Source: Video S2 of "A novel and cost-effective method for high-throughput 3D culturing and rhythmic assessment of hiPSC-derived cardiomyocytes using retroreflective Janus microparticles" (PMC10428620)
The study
The authors grow human iPSC-derived cardiomyocytes (heart muscle cells) as 3D spheroids on PAMCELL R100 plates, whose 100 µm pads of RGD-coated silica beads hold the cells in place, and test retroreflective Janus microparticles (RJPs) as optical probes of cell movement.

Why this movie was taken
It is the raw recording, before particle-tracking analysis, for the PAMCELL culture; companion movies cover AggreWell spheroids and 2D culture. Cultures were examined after 8 days; no drug is mentioned for this movie. RJPs are 1.5 µm silica particles with one metal-coated half carrying anti-connexin 43 antibody to bind the cell surface. They reflect white light back towards its source, and the signal depends on their angle. This is not fluorescence; the paper does not explain the blue tint. Single panel, inverted microscope, 20x objective. Methods give 10 frames per second and 1 min recordings, but this file's real-time interval is not confirmed. No clock or scale bar is evident in the frames shown.

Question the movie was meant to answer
Do the position and brightness of the particles on the spheroid change over time, and if so, in what pattern?

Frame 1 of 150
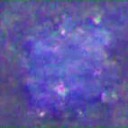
Human iPSC-derived cardiomyocytes have gathered here into a compact spheroid, filling most of the field as a rounded mass with an uneven edge, probably held from below by RGD beads that engage the cells' integrins. In cardiomyocytes generally, a spontaneous action potential opens L-type calcium channels, the entering calcium releases more from the sarcoplasmic reticulum, and myosin pulls on actin until calcium is pumped back and the cell relaxes. Gap junctions, built largely of connexin 43 in ventricular-type cells, pass the depolarisation from cell to cell, so a well-coupled spheroid can contract as one.

The Janus particles carry anti-connexin 43 antibody and should ride on the cell surface. A contraction that carries the surface along would shift a particle, while one that tilts it would change how much light returns to the source; brightness therefore reports orientation, not calcium or connexin amount.

In this frame several bright spots, probably single particles or small clusters, lie over the spheroid and around its margin, the largest over its lower half. Those at the rim may sit on cells or on the surrounding substrate, which should move less. One frame cannot show whether the tissue is contracted or relaxed, or beating at all; that needs repeated, reversible changes in the spots.

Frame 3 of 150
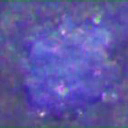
The spheroid shows no clear contraction over this short interval. The particles over its surface and those at its rim keep nearly the same positions and spacing, and its outline neither draws in nor spreads. The largest spot and the pair at the margin change slightly in appearance, but the fine texture of the whole field, including the area outside the tissue, changes at the same step, so this is more likely compression than particles tilting on moving cells.

Stillness this brief does not mean the cells are silent. If the recording runs at 10 frames per second, which is unconfirmed, only about 0.2 s has passed. Human iPSC-derived cardiomyocytes often beat about once a second or slower, resting between beats while calcium is held low and few myosin heads engage actin. The tissue could be in such a pause, or moving too little to resolve here. For now these positions serve as a provisional reference for later displacement.

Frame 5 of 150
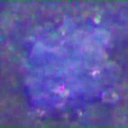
The spheroid has probably begun a contraction: several particles change together within one frame step and then largely hold that state. The particle near its right flank brightens sharply and its bright part shifts slightly inward, while the spots at its upper edge and lower left margin dim. The largest spot and the faint one below it also change shape. Such opposite responses fit a surface that tilts some reflective caps toward the light and others away, and fit a uniform lighting change poorly. The bright particle beyond the upper right edge stays in place, so the whole field has not shifted.

If this is a beat, calcium released throughout coupled cells would have engaged myosin almost together, and the hold would be sustained tension before calcium is pumped back. The outline barely draws in, perhaps because the pad anchors the base. Compression may exaggerate the changes; a return to the earlier pattern would support a beat.

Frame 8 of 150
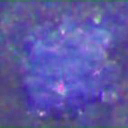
The spheroid is probably relaxing, which supports the earlier reading of a contraction. The particle responses reverse: the one near the right flank dims to a thin streak, while those at the upper edge and lower left margin brighten again. The largest spot, broken and dimmer during the contraction, brightens and fills out into one larger body, and faint spots emerge along the upper edge and right shoulder. The particle beyond the upper right edge stays put, so neither stage drift nor a uniform lighting change explains the pattern.

The change builds over three frame steps, whereas the onset took one. In cardiomyocytes, relaxation requires SERCA to return calcium to the sarcoplasmic reticulum and the sodium-calcium exchanger to expel it, letting myosin heads detach while stretched elastic elements recoil. These steps probably underlie the slower return, although compression could spread it over frames. Displacements stay small, so tilt is the clearer readout; one cycle does not establish rhythm.

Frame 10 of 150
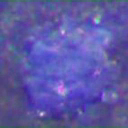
The spheroid is probably in the last part of relaxation or already at rest, because no new coordinated change follows the earlier reversal. The particles at the upper edge and lower left margin stay bright and in place, the right-flank particle remains a weak, slightly softer patch, and the outline is unchanged. The largest spot and the small one at the lower margin alter a little, but the particle beyond the upper right edge also changes appearance without moving. It therefore remains a useful check on position but a poorer one on brightness, and these small differences may be compression.

If the earlier change was a beat, low calcium now probably leaves few myosin heads attached while the cells await the next pacemaker depolarisation. A similar pattern recurring would be stronger evidence for beating than this quiet stretch.

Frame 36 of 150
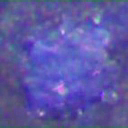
The spheroid is almost certainly beating: the particle pattern first seen around frame 5 recurs three times, with onsets at about frames 14, 23 and 32, and the same particles respond in the same directions each time. In the last of these, between frames 31 and 33, the right-flank particle brightens sharply while the upper-edge and lower-left spots dim and the largest spot weakens. Recovery then runs through frame 36, as calcium is probably cleared more slowly than it was released. The particle beyond the upper right edge stays put, and random compression would hardly repeat this pattern.

The beats come every nine to ten frames, or a little over 0.9 s if the unconfirmed 10 frames per second holds. Such even spacing suggests one dominant pacemaker site driving the cluster. Between beats the flank particle falls back to its starting brightness, so the tissue appears to relax fully before the next depolarisation.

At frame 36 the spots lie nearly where they did at frame 10, so the tissue returns to a similar shape, without obvious remodelling or particle loss. Shared timing suggests electrical coupling, but does not test connexin 43 itself.

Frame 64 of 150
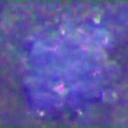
The spheroid is still beating with the same surface pattern, so its contractile and calcium cycling appear stable over this stretch. Onsets follow at about frames 42, 51 and 60, nine to ten frames apart as before, probably paced by regularly firing cells within the cluster. In the last, between frames 59 and 61, the right-flank particle flares while the upper-edge, lower-left and largest spots weaken, as at the earlier onsets.

The largest spot stays weak through frame 62 and recovers abruptly at 63, while the margin spots and the flank particle return more gradually and are mostly recovered by 64. Slow calcium removal and elastic recoil could set that gradual return for the tissue as a whole. The abrupt step in the largest spot more probably reflects a cap swinging through its reflecting angle, so the difference need not mean regional relaxation rates.

At a similar point in the beat, frames 36 and 64 show nearly identical particle positions, so no lasting shift or clear particle loss is evident.

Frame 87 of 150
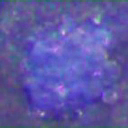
The spheroid is still beating, and its cells probably remain coupled and cycling calcium much as before. One beat begins at frame 69, and by frame 78 the next has started: the right-flank particle has flared while the upper-edge and lower-left spots are dim. This state peaks near frame 79, when the faint spot below the largest one also brightens. The margin spots are mostly recovered by frame 81, and the flank particle is weak by frame 83.

The surface then changes little until frame 86, suggesting near-complete relaxation, with low calcium and few attached myosin heads.

At frame 87 the flank particle strengthens slightly and the margin spots dim and shift a little inward, probably the start of the next contraction. That agrees with a period of about nine frames, so pacing has not drifted noticeably. Frames 83 to 86 keep the spot layout of frame 64, so no lasting remodelling or clear particle loss is evident. A spot that lights up outside the spheroid from about frame 68 and wanes over the following frames does not follow the beat; it is probably a loose particle turning.

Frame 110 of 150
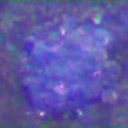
The spheroid is still beating with much the same timing, so its calcium cycling and pacing probably remain stable. A full beat follows the onset at 87, starting at 97. The surface then stays nearly still through frames 101 to 105, while the flank particle's residual glow fades. Between 105 and 107 that particle flares and the upper-edge and lower-left spots dim, as in earlier contractions. The lower-left spot regains most of its brightness by 109, and the flank particle is weak again by 110. Fast activation followed by slower return fits abrupt calcium release and more gradual removal by SERCA and the exchanger.

The largest spot now behaves differently. Between beats it is clearly dimmer than before, and at the onsets near 97 and 106 it brightens, whereas it usually weakened at earlier onsets. Its particles have probably come to rest at a different angle, although internalisation or partial detachment could also lower their return.

The spots at the margin keep their places and their full dimming with each beat, so this is probably a local change in how those particles sit rather than remodelling or weaker contraction of the whole spheroid.

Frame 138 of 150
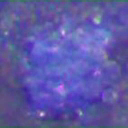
The spheroid is still beating with much the same timing, with onsets near frames 115, 125 and 134, so its pacing and calcium cycling probably remain stable. Its surface barely changes from frame 129 to 133, as expected between beats. By 135 the upper-edge and lower-left spots have dimmed fully while the flank particle brightens; the margin spots return over 136 to 138.

The flank particle's flare is now only about half its usual size, although the margin spots dim as much as ever. Weaker contraction would shrink both, so this particle has more probably turned or shifted on its cell. The largest spot brightens with this contraction, as at 107. Between beats it is dimmer still, which supports a lasting change in how its particles sit.

At a similar beat phase, frames 110 and 138 show nearly the same layout, arguing against lasting contracture or remodelling. A spot left of the spheroid, which flickered near the same place before, becomes steadily bright from about 130 and does not follow the contraction; it is probably a loose particle beside the tissue turning toward the light, not a tissue response.

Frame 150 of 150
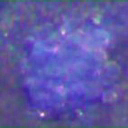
The spheroid completes one more beat and ends the movie relaxed, with pacing and calcium cycling probably unchanged. Its surface is quiet from frames 141 to 143. Within one frame step, by 144, the upper-edge and lower-left spots dim while the flank particle brightens, fitting abrupt calcium release through coupled cells. The contracted state holds through 145; the margin spots are bright again by 147, and the flank particle fades to a trace by 150 as calcium is probably cleared and myosin detaches.

The flank flare is the weakest yet, about a third of its early size, and the largest spot is a faint patch between beats. The margin spots still dim fully, so these two sites have probably lost reflecting orientation rather than the tissue losing force. The left edge barely moves as the lower-left particle dims, so anchored tissue there shortens little, and cap tilt remains the clearer readout.

This onset follows the last by ten frames. Onsets from frame 4 to 144 fit 15 intervals of about 9.3 frames, or roughly 64 beats per minute if 10 frames per second holds. Particle brightness and, more weakly, position therefore change rhythmically and reversibly. The spot left of the spheroid again ignores the beat, supporting its being unattached.

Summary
The cardiomyocytes in this spheroid contract and relax together, probably because each action potential spreads through gap junctions, releases calcium and engages myosin, before SERCA and the sodium-calcium exchanger clear the calcium. In other hiPSC-cardiomyocytes, calcium transients need both L-type entry and SERCA-filled stores (PMC3069979). The movie shows only surface motion, through bound Janus particles whose brightness depends on tilt.

Sixteen contractions are visible, with onsets at about frames 4, 14, 23, 32, 42, 51, 60, 69, 78, 87, 97, 106, 115, 125, 134 and 144. Each time the right-flank particle brightens while the upper-edge and lower-left spots dim. Onset takes one or two frame steps; all three sites are half recovered about 2.2 to 2.5 frames after onset.

Every interval is nine or ten frames, averaging 9.3. That is about 0.93 s, or 64 per minute, if 10 frames per second holds. The outline shortens little, perhaps because the RGD pad anchors the base, and the spheroid ends relaxed in nearly its starting shape. Two sites do change lastingly: the largest spot fades from about frame 97, and the flank flare shrinks over the last three beats.

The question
Yes: both brightness and position change, in a rhythmic and reversible pattern, but brightness changes far more. Frames 3–8, 31–36, 59–64, 105–110, 133–138 and 141–150 show it best. The flank particle brightens as margin spots dim, then both return. Averaged over all beats, the upper edge and right shoulder draw inward by about 1% of the spheroid's width and return, while the left edge barely moves. The particle beyond the upper right edge nearly stays put, and the kymograph, which samples only background outside the spheroid, shows no clear rhythm, so stage drift or pulsing light is unlikely.

The movie answers the rhythm of brightness clearly but position only partly, because shifts within a single beat are near the resolution and compression limit. The absolute rate depends on the unconfirmed frame interval.

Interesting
First, the flank flare falls to about a third of its early size by the last beat, while the margin spots dim as fully as ever. Weaker contraction should reduce both, so the flank particle has probably turned or moved on its cell. My confidence in the change is high, in its cause moderate. A lone particle of this kind is therefore a poor gauge of contraction strength. Calcium or force recording alongside several particles per region would test this.

Second, the largest spot usually weakens at onsets up to frame 87 but brightens at most from 97 on, and by 150 is only a faint patch. Its particles may slowly rotate, be internalised or detach. The fading is certain and the change in response fairly so; the cause is open. Longer recording with fluorescent particles and a membrane dye would separate these.

Third, neighbouring surface sites respond in opposite directions within the same beat: at the lower margin the left spot dims as the right one brightens. With the uneven inward movement, this may reflect local bending around an anchored base rather than uniform shortening. The opposite responses are certain, the bending is not. Particle tracking in three dimensions, on pads of different size, could map it.

